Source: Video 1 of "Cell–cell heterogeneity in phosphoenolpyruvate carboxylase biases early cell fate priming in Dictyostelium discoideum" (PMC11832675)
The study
The authors knock out PEPC, a glucose-metabolism enzyme, in D. discoideum and ask how it relates to differentiation into prestalk and prespore cells, using reporters, chimeras and pulse-chase labelling.

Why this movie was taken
It is the wild-type (Ax2) reference for comparison with the PEPC knockout. Starved cells develop on agar, which is cut out and imaged upside down on cover glass under liquid paraffin. Green: ecmAO:Achilles, a prestalk reporter. Magenta: pspA:mCherry, a prespore reporter. Top left, green; top right, magenta; bottom left, transmitted light; bottom right, merge. The printed clock gives hours:minutes after nutrient removal, from 08:00 to 24:00 (about 2 min between distinct frames, calculated from the frame count). Scale bar 100 µm.

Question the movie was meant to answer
When and where do the prestalk and prespore reporters appear in wild-type cells, and how are they arranged as the multicellular structures develop?

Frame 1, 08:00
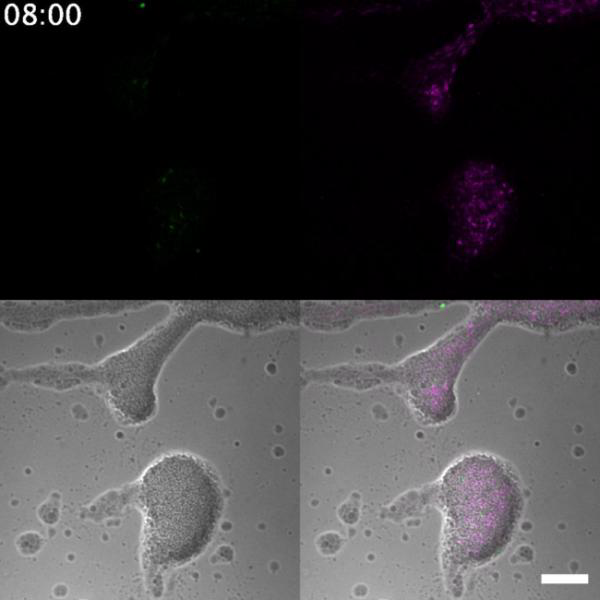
These are starved wild-type Dictyostelium cells that have stopped feeding and are building a multicellular body. In this species, cells relay pulses of cAMP and crawl toward the source in streams. They collect into a mound, which then raises a tip and goes on to form a slug or a fruiting body. Along the way cells diverge: prespore cells, sustained by cAMP, make spore-coat and surface proteins, while prestalk cells, many responding to the polyketide DIF-1, make extracellular matrix proteins such as EcmA. pspA:mCherry and ecmAO:Achilles report these two programmes, and this Ax2 run sets the normal timing and layout against which the PEPC knockout will be judged.

At 08:00 the cells are in late aggregation. One compact mound still has short tails, probably the last of its incoming streams, while its neighbour remains joined to thick streams. Prespore expression has already begun: pspA-positive cells are scattered through the mound and also lie within the streams, so this programme does not wait for a finished mound or a tip. ecmAO is faint and limited to a few scattered cells, plus one bright cell at a stream's edge. Achilles matures quickly, so the weak signal probably means little promoter activity, although display scaling limits comparison between reporters. Neither cell type yet occupies its own territory.

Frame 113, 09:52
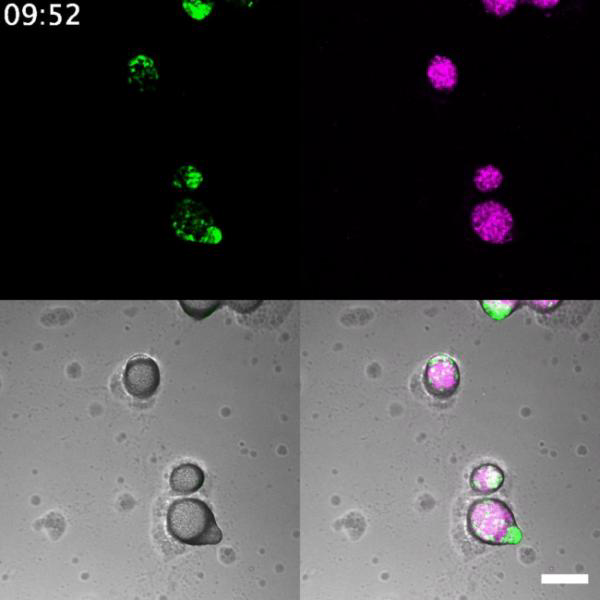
The streams have broken up into separate mounds, and in the largest, prestalk cells now form a tip. By 08:56 the stream-fed aggregate is detached and the large mound has pinched into two unequal mounds. Group size is known to depend on cell adhesion, motility and secreted counting factor, though the cause of this split isn't visible.

The isolated mound turns as it rounds up: its main group of ecmAO cells sweeps from one side to the other between about 08:56 and 09:20, at roughly 10° per minute, and the pspA pattern turns the same way more slowly. Mound cells are known to circle while prestalk cells move inward to the tip (PMC9623536).

Both programmes intensify. pspA:mCherry rises steadily and fills the mound bodies, partly because the stable protein accumulates and cells pack more deeply. ecmAO climbs from a few faint cells to many bright ones, so its strong expression follows pspA's but precedes the tip. Prestalk cells begin scattered, gather along one edge of the large mound, then fill a protrusion nearly free of pspA by 09:52. This favours sorting, probably by cAMP chemotaxis and differential adhesion, though local induction may contribute. Many ecmAO cells still lie among prespore cells, and the smaller mounds have at most a faint pale cap, so sorting is incomplete.

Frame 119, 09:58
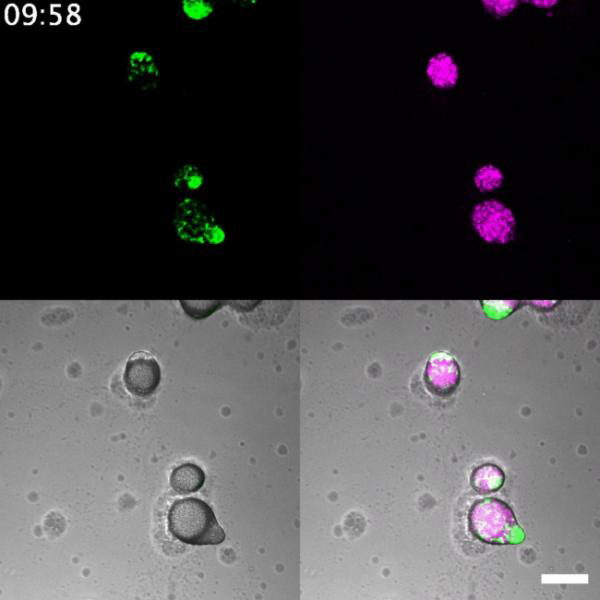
Prestalk sorting is now under way in the smaller mounds too, each on its own schedule. In the small mound beside the tipped one, most ecmAO cells already lie on one side at 09:52. Over six minutes this group packs a little tighter and swings roughly 30° round the mound, leaving only dim cells elsewhere. The isolated mound's ecmAO cells stay concentrated toward one pole, where a pale cap becomes more prominent beyond the prespore mass, probably an emerging tip.

These mounds are only about 70 µm across, and Dictyostelium cells typically crawl around 10 µm per minute, so the cells could easily cover such distances. New transcription, translation and fluorophore maturation would hardly shift a cluster so fast, so movement of existing prestalk cells is the better explanation. The pspA pattern shows no matching turn in the plane, which suggests that the ecmAO cells move relative to their prespore neighbours, although rolling of the mound in depth could contribute.

pspA changes little, so the rearrangement needs no visible change in prespore expression. The large mound keeps its ecmAO-rich tip, barely longer, with many prestalk cells still scattered behind it.

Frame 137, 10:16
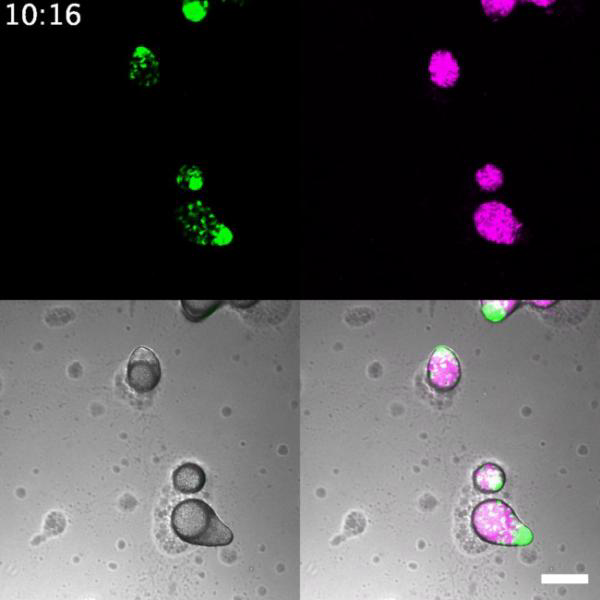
The tips are becoming organised body fronts, and prespore cells now follow prestalk cells into the new axis. In the large mound, the ecmAO-rich tip advances about 15 µm in 18 minutes and its base broadens, turning the mound pear-shaped. The pspA mass, rounded before, now tapers toward that base. Net advance is far slower than a single cell crawls, so elongation probably reflects collective rearrangement. Tips are known to act as cAMP organisers, which could draw both cell types forward.

The isolated mound confirms its emerging tip: by about 10:08 ecmAO cells gather at the pole of the once pale cap, and the body lengthens into an egg shape with pspA behind. The smallest mound stays round, but its ecmAO cluster, which had been swinging round the edge, stops at about 10:00 and then holds one side, so its position may now be fixed without any outgrowth.

Many ecmAO cells still lie among prespore cells. Some may be late sorters, others anterior-like cells, which normally remain scattered there; the reporter cannot separate them.

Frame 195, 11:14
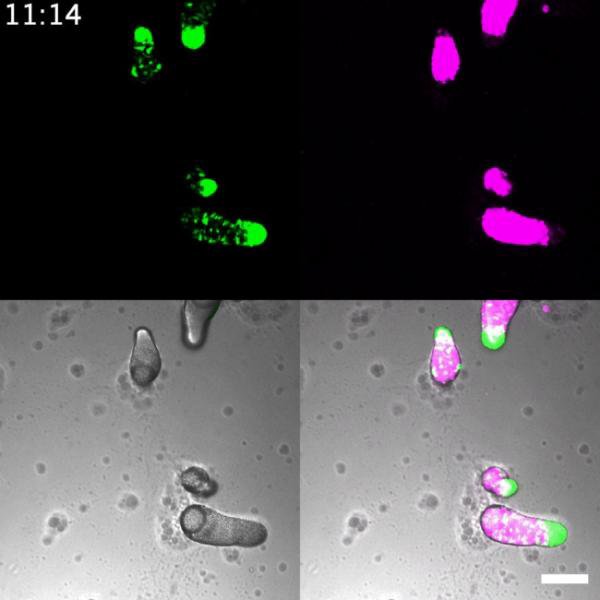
The mounds are being remodelled into elongated, slug-like bodies with a prestalk front and a prespore body. The largest tip advances about 70 µm in 58 minutes while its rear moves only about 20 µm, so the body mostly lengthens and narrows. Its rounded rear shrinks as cells apparently feed into the finger, probably through collective crawling and rearrangement inside the slime sheath. A neighbour at the field's edge extends at a similar pace.

The smallest mound, round until about 10:44, then bulges where its ecmAO cluster sat, supporting sorting before tip outgrowth. The isolated mound draws out a narrow, ecmAO-rich tip.

pspA:mCherry keeps rising to near display saturation, through continued synthesis or accumulation, while remaining weak in the tips. Scattered ecmAO cells persist behind all the tips, increasingly consistent with anterior-like cells. Some lie along the isolated body's rear flanks. Overlap behind the caps may be depth mixing, so it doesn't establish co-expression.

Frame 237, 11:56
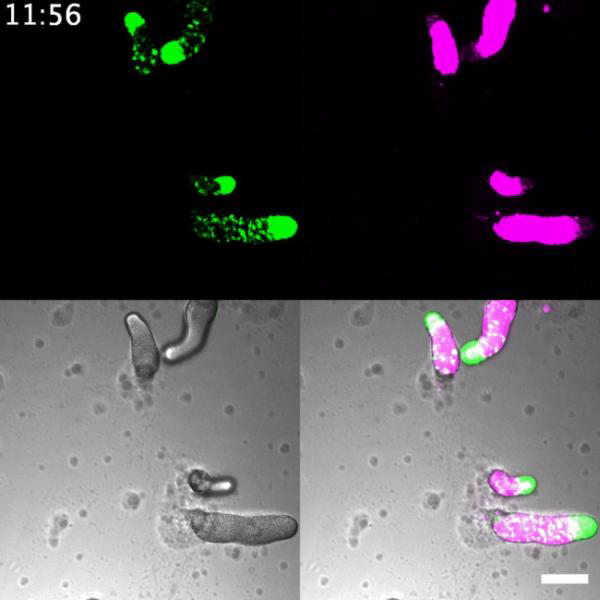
The bodies are changing from elongating fingers into migrating slugs, with rears now leaving the mound sites. The largest tip advances about 65 µm in 42 minutes, while its rear moves about 25 µm and the rounded base is absorbed into a more even cylinder. Dim pspA specks stay behind, probably shed cells or debris at the vacated site. The isolated body also lifts its rear from its base and tilts, and the smallest draws out a short finger, so small groups follow the same programme.

The prestalk front appears to steer. From about 11:28 the neighbour's ecmAO-rich tip swings sideways, and its pspA body bends behind it, as expected if the tip organises cAMP signalling. It ends beside the isolated body; neither the cause of the turn nor any fusion is visible.

The largest slug's pspA-poor prestalk cap stays near a fifth of its length, the usual share in slugs (PMC3107940), so proportions hold during elongation. ecmAO cells remain scattered to the rear, fitting anterior-like or rearguard cells better than unfinished sorting.

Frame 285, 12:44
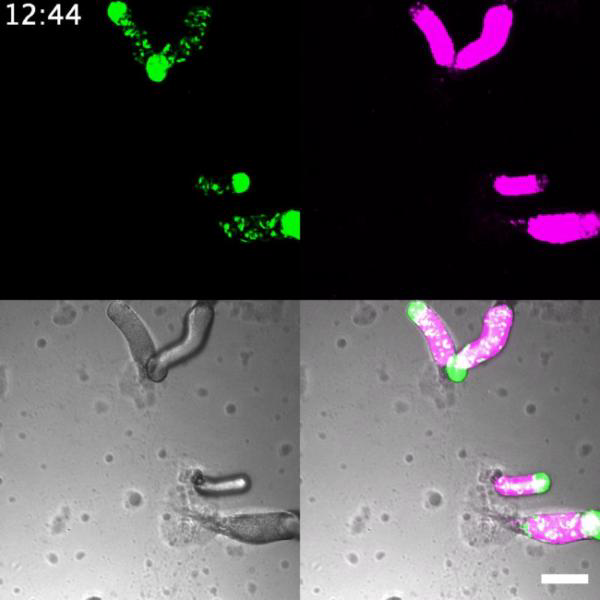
The largest body is now migrating as a slug. Its prespore rear advances about 75 µm in 48 minutes, well ahead of the previous pace, so it now travels rather than mainly lengthening. It tapers into a wrinkled tail reaching back to the vacated mound, probably collapsed slime sheath. A few pspA specks lie in this tail, so some may be stragglers rather than debris left at the mound. ecmAO cells sit at the extreme rear, behind most pspA signal, supporting a rearguard population. The front of its prestalk tip has left view, so the cap's proportion can't be judged.

The smallest body straightens and extends its tip about 30 µm, but its rear barely moves, so it is still elongating.

The neighbour's prestalk tip crosses the isolated body's rear between about 12:28 and 12:44. Both outlines remain visible where they overlap and each keeps its own cap and main prespore column, suggesting crossing at different depths rather than fusion; cell exchange can't be excluded.

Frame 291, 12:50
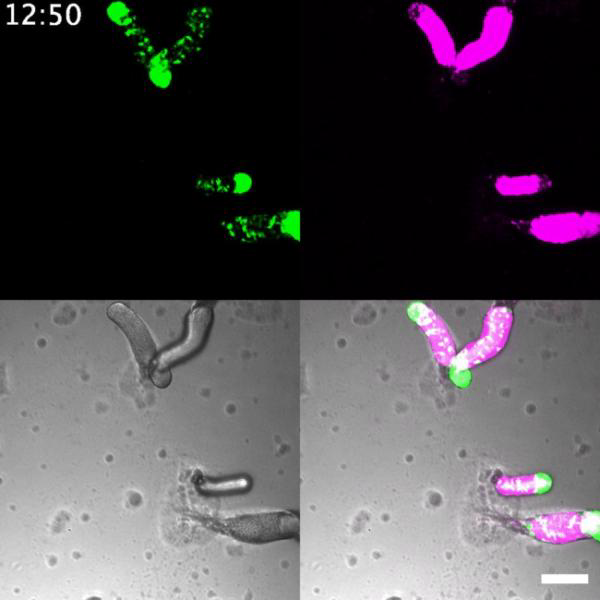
The neighbour's prestalk tip pushes past the isolated body's rear, supporting crossing rather than capture. Its ecmAO-rich cap advances steadily by about 13 µm in six minutes, near the slug pace seen earlier, and emerges as a distinct rounded front. The isolated body stays almost still instead of being drawn along by the passing tip. The two prespore columns now touch at the crossing in projection, while remaining distinct along the rest of their length, so contact between their cells is possible and fusion isn't excluded.

The neighbour's main pspA boundary barely advances, so the prestalk region lengthens ahead of the prespore mass, with more ecmAO signal behind the cap. Prestalk cells are probably moving forward first, although a change in depth at the crossing could reveal cells that were hidden. Faint pspA at the cap's base may come from a few prespore cells or out-of-focus signal; the cap itself is almost free of it.

The other bodies move only a few micrometres, yet their scattered ecmAO cells change arrangement every two minutes. This suggests that anterior-like cells stay motile within a stable pattern, though individuals can't be tracked reliably.

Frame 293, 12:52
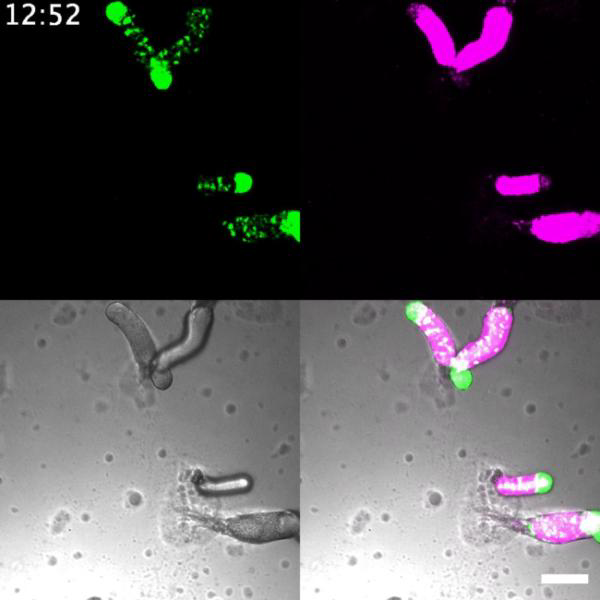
The slugs keep their pattern and creep forward only slightly, as two minutes is short for whole-body movement. The neighbour's prestalk cap advances about 3 µm past the isolated body, consistent with its recent pace, while its main pspA boundary stays almost fixed. The isolated body's tip and the largest slug's rear each shift by a similar few micrometres, near the limit of what can be measured here, and the smallest body hardly moves.

The scattered ecmAO cells again change their arrangement behind stable caps, including in the smallest body, where the outline is nearly still. Body drift alone therefore can't account for it. Cells crawling at typical speeds could move one or two cell lengths in this time, so motile anterior-like cells remain the likeliest explanation, though small focus changes could also alter which cells appear. Neither reporter shows a clear change in expression, and the stable caps give no sign of the start of culmination.

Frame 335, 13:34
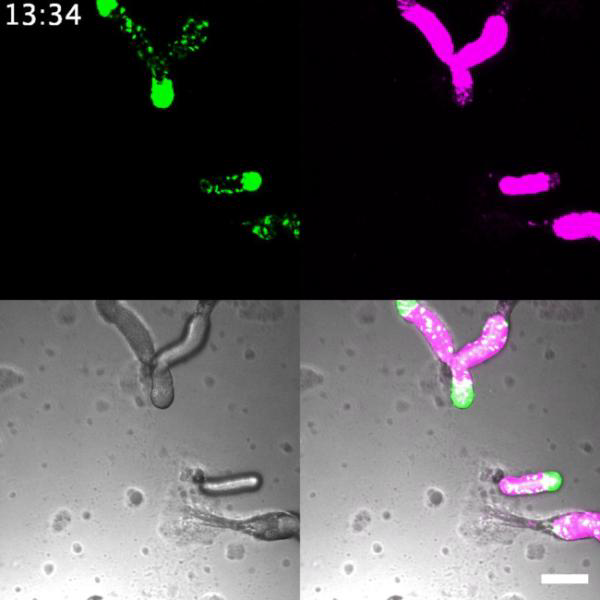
The neighbour's prespore cells now follow its prestalk cap past the crossing. The cap keeps advancing, about 40 µm in 42 minutes, while sparse pspA appears at its base by 13:00 and builds into a dense prespore column from about 13:12. The earlier lag of the pspA boundary was therefore temporary. Either prespore cells squeezed through behind the tip or a hidden part of the column came into focus. Its rear also moves forward, so the body is travelling. The column is continuous in projection with the isolated body's rear, so mixing there can't be excluded, although each slug keeps its own cap.

Dim pspA specks now dot the neighbour's cap, which was almost free of them before, and similar specks lie in the smallest one's cap. They could be prespore cells entering or left in the tip, or former prespore cells retaining stable mCherry; the frames can't distinguish these.

The largest slug's rear advances about 45 µm, stretching its sheath-like tail, where a few pspA specks and ecmAO cells trail. The smallest body's tip gains about 20 µm and its rear roughly half that, so it still lengthens. No slug shows culmination.

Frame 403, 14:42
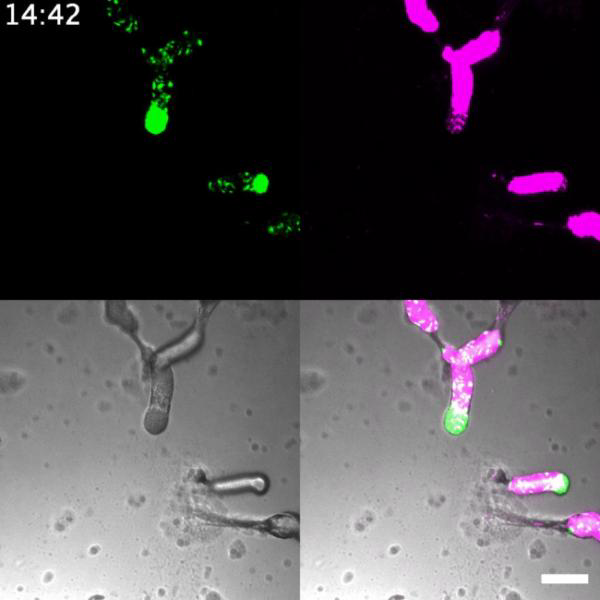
The isolated slug is pulling clear of the crossing and seems to leave part of its prespore rear behind. Its pspA column narrows there by about 14:08, parts by 14:20, and its rear then moves on, joined to the site by a thin strand, probably collapsed sheath. A pspA lobe remains, continuous in projection with the neighbour's column. Prespore cells were therefore probably shed or transferred where the bodies crossed, though mere overlap remains possible.

The neighbour advances steadily, about 55 µm in 68 minutes, and draws a longer prespore column behind its ecmAO-rich cap. pspA specks now reach through most of that cap, so prespore cells are probably entering it or being carried forward with it.

The smallest body's rear now keeps pace with its tip, marking a shift from elongation to migration. pspA reaches further into its front and the ecmAO cap shortens, with prestalk cells gathered just behind. This may be mixing or tilting of the tip; it doesn't establish culmination. The largest slug's rear slows to roughly half its earlier pace, and its ecmAO cells look dimmer, perhaps through focus.

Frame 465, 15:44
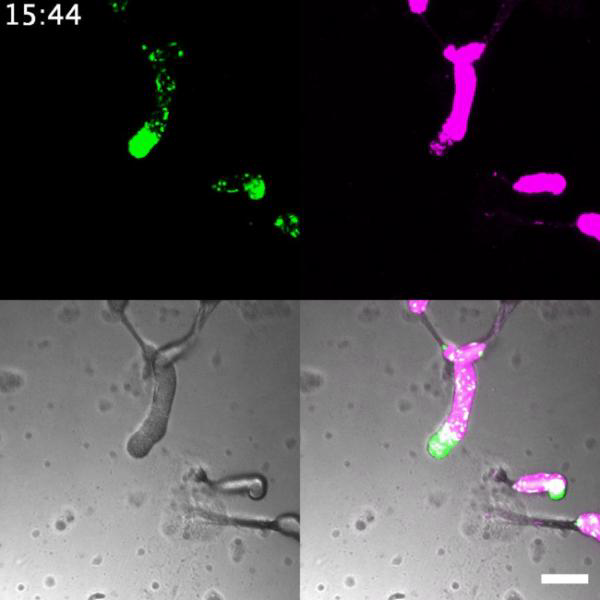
The neighbour slug keeps migrating and makes a turn, led by its prestalk tip. Its ecmAO-rich cap advances about 65 µm in 62 minutes, swinging aside mostly after 15:24, and the prespore column curves behind it. Meanwhile its pspA-filled rear arm shortens by about 40 µm toward the crossing and the column ahead lengthens, so prespore cells are probably feeding round the bend, leaving a thin, sheath-like tail. The small pspA lobe stays put as the isolated slug moves off, strengthening the case for shed or transferred cells over mere overlap.

The smallest slug stalls at its front. From about 15:12 its ecmAO cap curls sideways while its rear gains about 15 µm, shortening the body. This may be a turn or a tip starting to rise before culmination, but no stalk is visible.

The largest slug's rear creeps about 20 µm. Its rear ecmAO cells brighten again, consistent with focus causing the earlier dimming, and remain behind or among prespore cells as a rearguard would.

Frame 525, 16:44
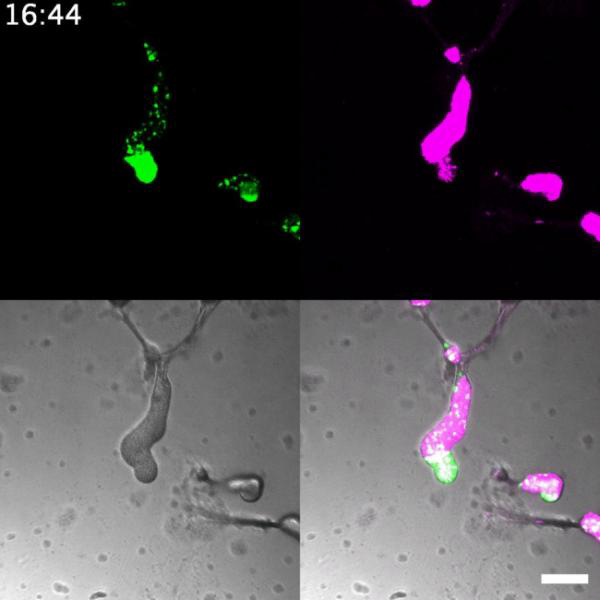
The neighbour slug pauses, re-aims its tip and pulls free of the crossing. Its prestalk cap rounds up and advances only about 15 µm by 16:14 while prespore cells close in behind. It then pushes out a narrower lobe in a new direction, and the front gains roughly 55 µm over the hour. The prespore column bulges at the bend, so the tip probably turns first and the body catches up, as expected if the tip organises cAMP signalling. pspA inside the lobe strengthens, still in specks, from prespore cells entering or carried forward, retained mCherry or depth overlap. The waist suggests tip remodelling, but no stalk is visible.

Its rear arm is absorbed by about 16:14, and the tapering rear then moves away from the pspA lobe left at the crossing. That lobe stays as a compact group about 35 µm across containing ecmAO cells too, confirming that it is a separate remnant, though its parent slug remains uncertain.

The smallest slug's rear gains about 15 µm behind a stalled, curled front, making it stubbier; its ecmAO cap dims in places, perhaps through tilting. The largest slug's rear slows to about 10 µm.

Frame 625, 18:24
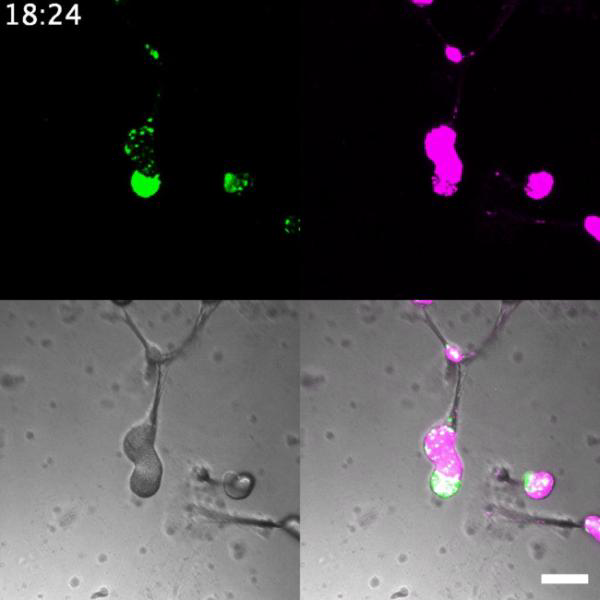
The bodies stop migrating and contract, either as another pause like the one before or as a first step toward culmination. The neighbour slug's rear advances about 110 µm, over half of that by 17:16, while its front gains only about 30 µm and nearly stops by 17:52. Its length falls from roughly 230 to 155 µm, forming two rounded lobes ahead of an emptied sheath-like tail. In normal culmination the rear also catches up with a halted tip, but obstruction or bending out of plane would look the same.

Its ecmAO cap rounds up while pspA extends through more of it, because a tilting tip overlaps prespore cells in projection or because pspA-positive cells keep entering it. Scattered ecmAO cells concentrate in the rear lobe and thin out at the waist, but their later role can't yet be judged.

The smallest slug becomes a ball about 60 µm across by 18:08, its ecmAO patch shifting toward the old tail. This favours an upward-tilting or rotating body over a simple turn. No stalk is visible. The largest slug's rear almost stops; the shed remnant stays put.

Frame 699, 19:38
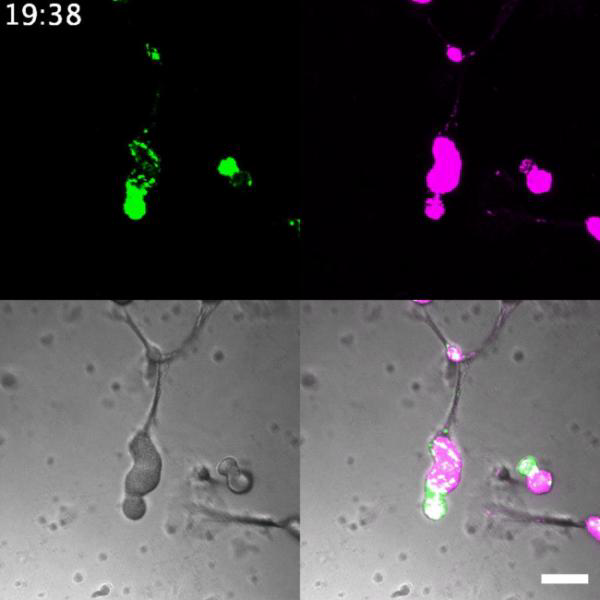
The prestalk fronts remodel into distinct tips, separated by a waist from the prespore mass. In the smallest body, ecmAO cells gather by 18:36 into a compact knob beside the ball and then protrude, forming a cap about 40 µm wide with only speckled pspA. In the neighbour, the tip holds until about 19:00, bulges to one side, then advances about 45 µm, mostly after 19:12. Its old waist smooths out as a new one forms just behind the prestalk knob, while the rear moves less than 20 µm.

Renewed forward growth makes the neighbour's halt look like another pause to remodel its tip. Early culmination remains possible, but no stalk is visible.

The neighbour's knob now carries strong pspA as well as ecmAO, close to display saturation even at its outer end, although it projects clear of the prespore body. Tilting alone therefore can't explain it. Prespore cells have probably moved into the tip, and some may be converting while retaining stable mCherry; overlap of cells at different depths prevents calling single cells double-positive. Its ecmAO cells spread behind the knob and along its flanks, perhaps anterior-like cells beginning to relocate.

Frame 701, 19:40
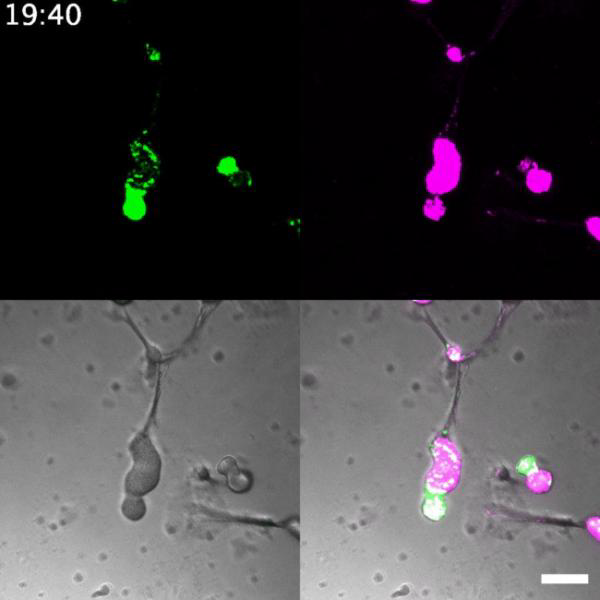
The two bodies hold their waisted shape, and two minutes brings no new stage. The neighbour's prestalk knob shifts only a micrometre or two and its prespore rear draws in by perhaps 3 µm, while the smallest body's knob and prespore ball stay nearly still. The waists persist, and no stalk is visible.

Within the neighbour's nearly fixed prespore body, ecmAO cells still change their arrangement, mainly along one flank and in the band just behind the prestalk zone. They are therefore probably still crawling, although slight focus changes could contribute. In normal culmination, anterior-like cells move to the top and base of the prespore mass to form the upper and lower cups. The band lies where an upper cup could form, but this interval shows no net movement toward it.

pspA in the neighbour's knob looks slightly more broken up, but too briefly to indicate sorting or loss of expression.

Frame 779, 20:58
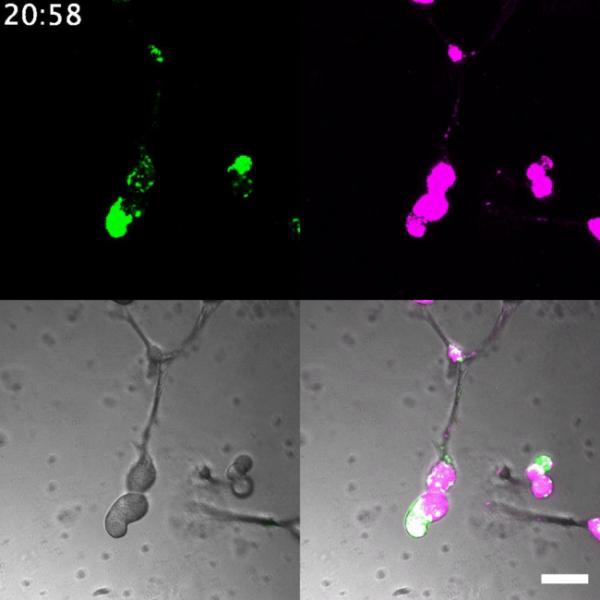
Both bodies are moving their prespore cells forward through the waist, so the prestalk front again leads a travelling mass. In the neighbour, the pspA gap behind the prestalk knob closes by 19:52. From 20:20 the front lobe swells with prespore cells and bends to one side, while the rear lobe shrinks. Front and rear each advance roughly 50 µm, yet the waist stays in almost the same place. Cells are therefore probably squeezing through a fixed constriction, perhaps a tight ring of slime sheath, which doesn't itself travel with the slug. This is migration rather than culmination.

The smallest body follows later: its ecmAO cap swings round by 20:44, and a pspA lobe builds behind it by 20:58.

In the neighbour, scattered ecmAO cells stay mostly in the rear lobe and are sparse in the new prespore lobe, so no upper cup is forming. pspA stays strong in its tip, and no stalk is visible.

